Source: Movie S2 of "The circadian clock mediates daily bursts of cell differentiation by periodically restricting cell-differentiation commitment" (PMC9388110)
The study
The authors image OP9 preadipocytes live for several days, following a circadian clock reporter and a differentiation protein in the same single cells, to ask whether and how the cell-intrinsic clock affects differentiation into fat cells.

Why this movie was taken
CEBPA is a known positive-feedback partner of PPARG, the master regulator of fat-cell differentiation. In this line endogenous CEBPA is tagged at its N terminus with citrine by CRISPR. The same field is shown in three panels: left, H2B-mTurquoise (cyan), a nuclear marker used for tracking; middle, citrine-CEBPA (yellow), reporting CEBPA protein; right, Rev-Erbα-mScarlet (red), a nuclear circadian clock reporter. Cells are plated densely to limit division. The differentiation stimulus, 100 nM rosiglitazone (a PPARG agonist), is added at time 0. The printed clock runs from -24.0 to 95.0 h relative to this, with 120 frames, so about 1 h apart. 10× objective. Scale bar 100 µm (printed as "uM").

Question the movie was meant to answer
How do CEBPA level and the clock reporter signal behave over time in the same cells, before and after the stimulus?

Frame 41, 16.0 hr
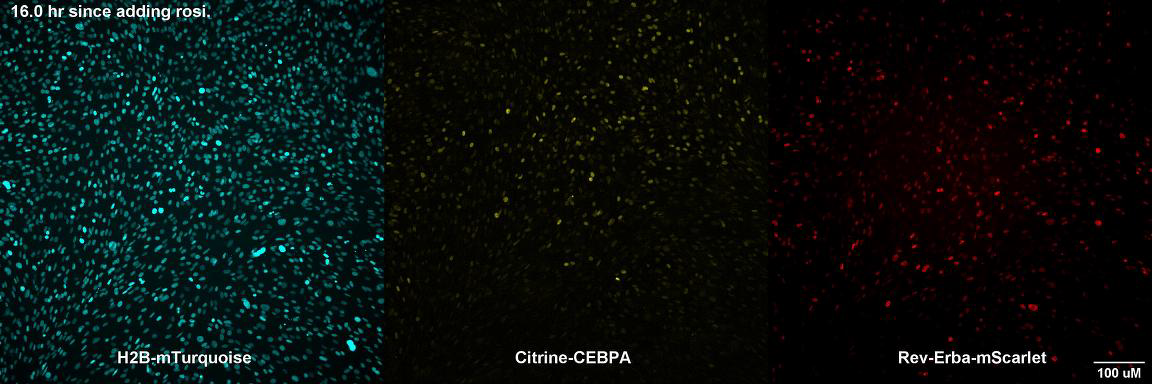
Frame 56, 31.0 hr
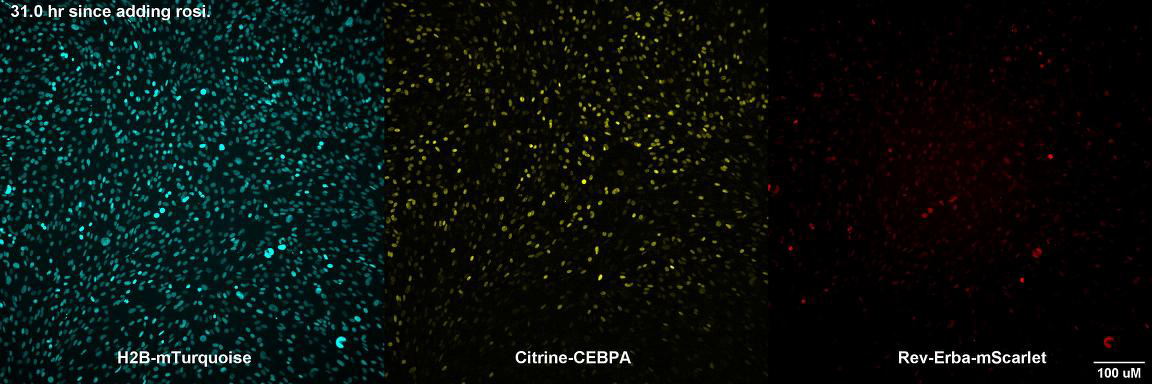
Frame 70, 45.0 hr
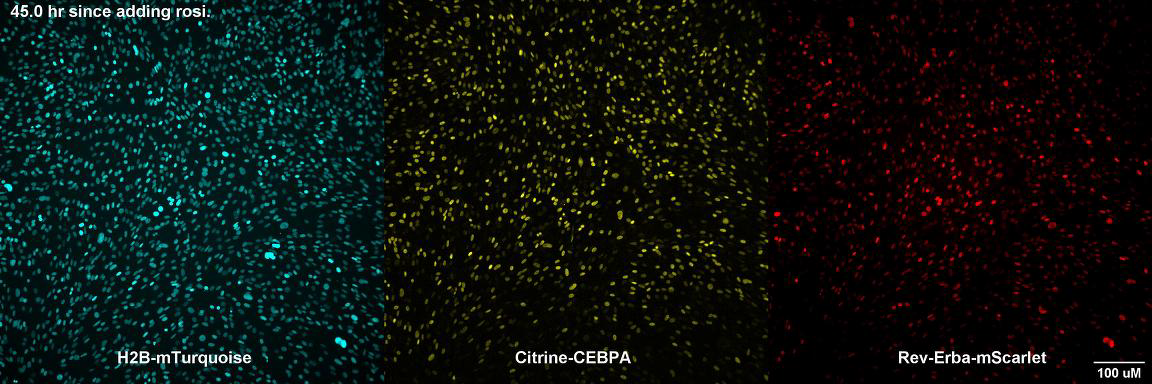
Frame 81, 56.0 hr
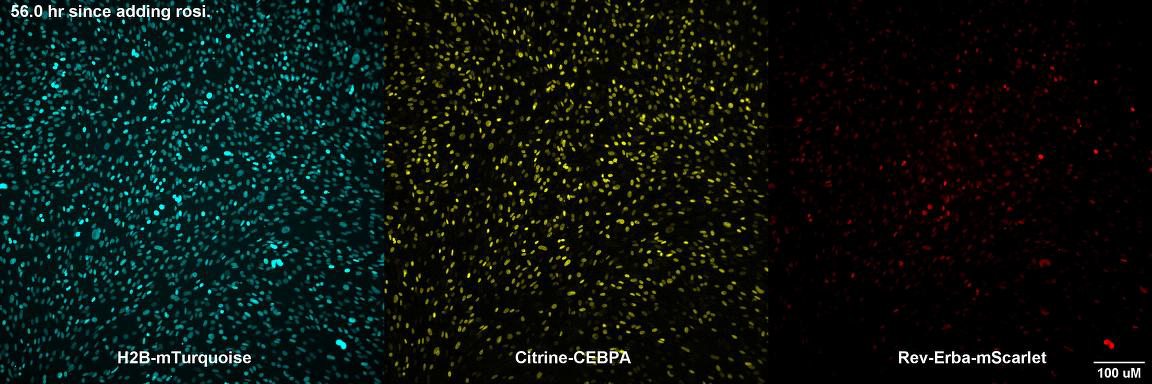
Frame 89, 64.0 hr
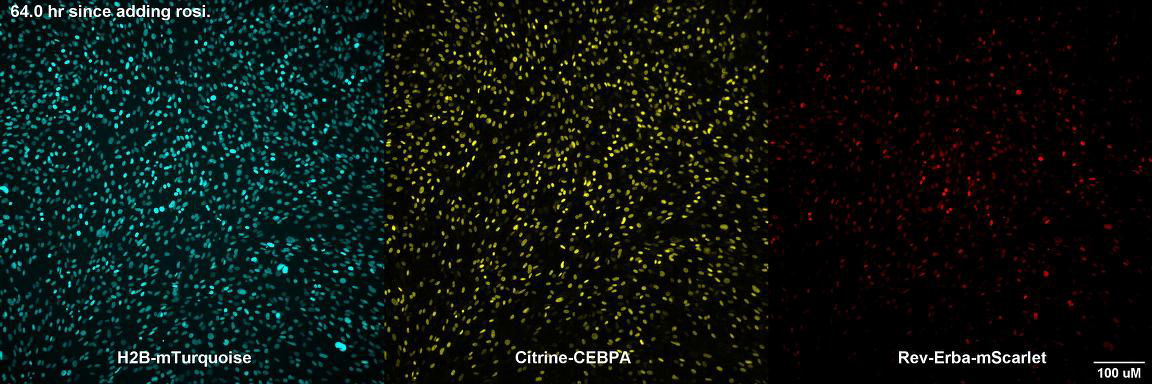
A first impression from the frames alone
Neighbouring preadipocytes enter the CEBPA-high state hours to days apart after one shared stimulus, and about a quarter stay weak. The frames show a few nuclei pulling ahead by 13-16 h beside dim neighbours. More join through 30-60 h, and weak nuclei remain at 78-95 h. The earlier measurements give clearly labelled nuclei as about 2% at 3 h, 30% at 24 h, 60% at 48 h and 75% from 78 h. PPARG-CEBPA positive feedback is established and predicts threshold entry cell by cell. What sets each cell's delay is inference: starting PPARG or CEBPA level, local conditions, or clock phase at stimulation. A spread longer than one clock cycle means that some cells pass a full Rev-Erbα rhythm on the drug without entering, which is what a gate missed on the first day could look like.

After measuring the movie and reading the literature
Fat-cell precursors switch on CEBPA days apart
After one shared dose of drug, precursor cells in one imaged layer turn on the fat-cell protein CEBPA at times spread over about three days instead of together, which the source paper already plots.

Preadipocytes given one dose of rosiglitazone do not raise CEBPA in step. Counting every H2B nucleus, bright citrine-CEBPA is seen in 302 of 1,259 at 24 h, 727 of 1,256 at 48 h and 994 of 1,321 at 78 h, then levels off. Before the drug it is essentially absent.

The main doubt was whether all cells rise together and cross a brightness line at different times. Brightness does contribute: threshold time falls with plateau (r=-0.54). But the distribution is bimodal from 24 h with a growing bright mode, its shape changes as no scaled common curve would, and 46 strict tracks reach half their own plateau anywhere from 26 to 66 h, almost regardless of plateau. Of 75 followed nuclei, 14 cross before 24 h, 29 by 48 h, 20 by 72 h, 5 later and 7 never. Tracking is weak here, so the snapshots carry the claim.

The 'quarter that stay weak' is too high: only 80 of 664 brighter-H2B nuclei are weak at the end, so dim or out-of-focus nuclei probably inflate it (inference). Neighbourhood matters little.

The cause is untested in this movie. Pre-drug citrine correlates with early entry (rho -0.43), but this shrinks to -0.24 once position and other channels are removed. Rev-Erbα peak time at drug addition does not predict delay. Entry into CEBPA is nearly steady, with modulation 0.07-0.10 of the mean across thresholds and no consistent relation to the clock; the PPARG movie, measured identically, gives 0.21-0.30 with r=0.62-0.69. So a missed gate cannot be read from staggering, although this field does not exclude one. In the paper's own siBmal1 data PPARG commitment still spreads over days, so the clock shapes the timing rather than creating the spread.

The stagger repeats in the one other movie. The source paper reports it: Fig. 4H plots these CEBPA traces taking off at scattered times, Fig. 1B-C shows PPARG cells switching days apart with 21.6% staying low, the text names great variability and waiting for the next window, and Fig. 5 models it. A companion study reports variable timing and delayed, abrupt CEBPA-PPARG feedback. The finding is real but already printed. Only a contrast between steady CEBPA and bursty PPARG entry remains, which one field per line cannot establish.

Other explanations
1. Clock phase at drug addition sets the delay (about 7% as main cause). AGAINST: Rev-Erbα peak times around the drug span only -5 to +1 h (10-90%) and do not predict delay (rho 0.01, n=75; 0.02, n=108). A narrow range limits this test.
2. A daily gate missed and retaken, on top of variability (about 50% that it contributes to CEBPA timing). FOR: published bursts of PPARG commitment (Fig. 2D; Fig. 3F), CEBPA slope ripple lost with siBmal1 (Fig. 4I); Movie S1 entry modulation 0.26-0.30 of mean at four of five thresholds (0.21 at the fifth), r=0.62-0.69 with Rev-Erbα slope. AGAINST in this movie: modulation 0.07-0.10 and r -0.40 to +0.30 across thresholds; quadrants 0.10-0.19 with r≤-0.04. Also, with siBmal1 the published PPARG commitment times still spread over about two days (Fig. 3F), so the clock is not needed for spread as such.
3. All cells rise together, differing only in brightness (about 5% as the whole story; a contribution to threshold times is shown by r=-0.54). AGAINST: bimodality, changing shape, own-plateau half-times.
4. Focus, overlap or illumination. Does not remove the stagger: 153 of 629 bright-H2B nuclei on at 24 h, 389 of 628 at 48 h, 584 of 664 at 95 h. Likely (80%) inflates the weak quarter; it may also drive the early vertical gradient.
5. Crowding or neighbours. Density not supported; weak neighbour correlation remains unexplained.

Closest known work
PMC9388110 (source, opened): nearest. Same line, same stimulus, same staggered CEBPA traces and high/low split, plus the gate-and-variability explanation. Left as new: only the CEBPA-high fraction over time and its near-steady entry in one field.
PMC9721491 (opened at passages): OP9 citrine-PPARG and FABP4-mKate2 live traces with marked cell-to-cell variability, bimodal PPARG, CEBPA-PPARG feedback engaging abruptly after a delay; differs in DMI stimulus and in not imaging CEBPA live in the passages read.
The source credits bistability and variability to its refs 7, 8, 11, 23, 28, which five searches did not find as open text.

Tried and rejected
Nearest-neighbour and optical-flow linking gave only 35-68 long tracks in the main movie; linking with H2B intensity gave more but with swaps. A check printed nothing and was rerun as a check. Rejected: one curve scaled by brightness, saturation, repeated frames, density, starting clock phase. Weakened on checking: pre-drug citrine as predictor (rho -0.43 to partial -0.24). Higher Rev-Erbα in high-citrine nuclei is already present before the drug and was not pursued as it may reflect focus.

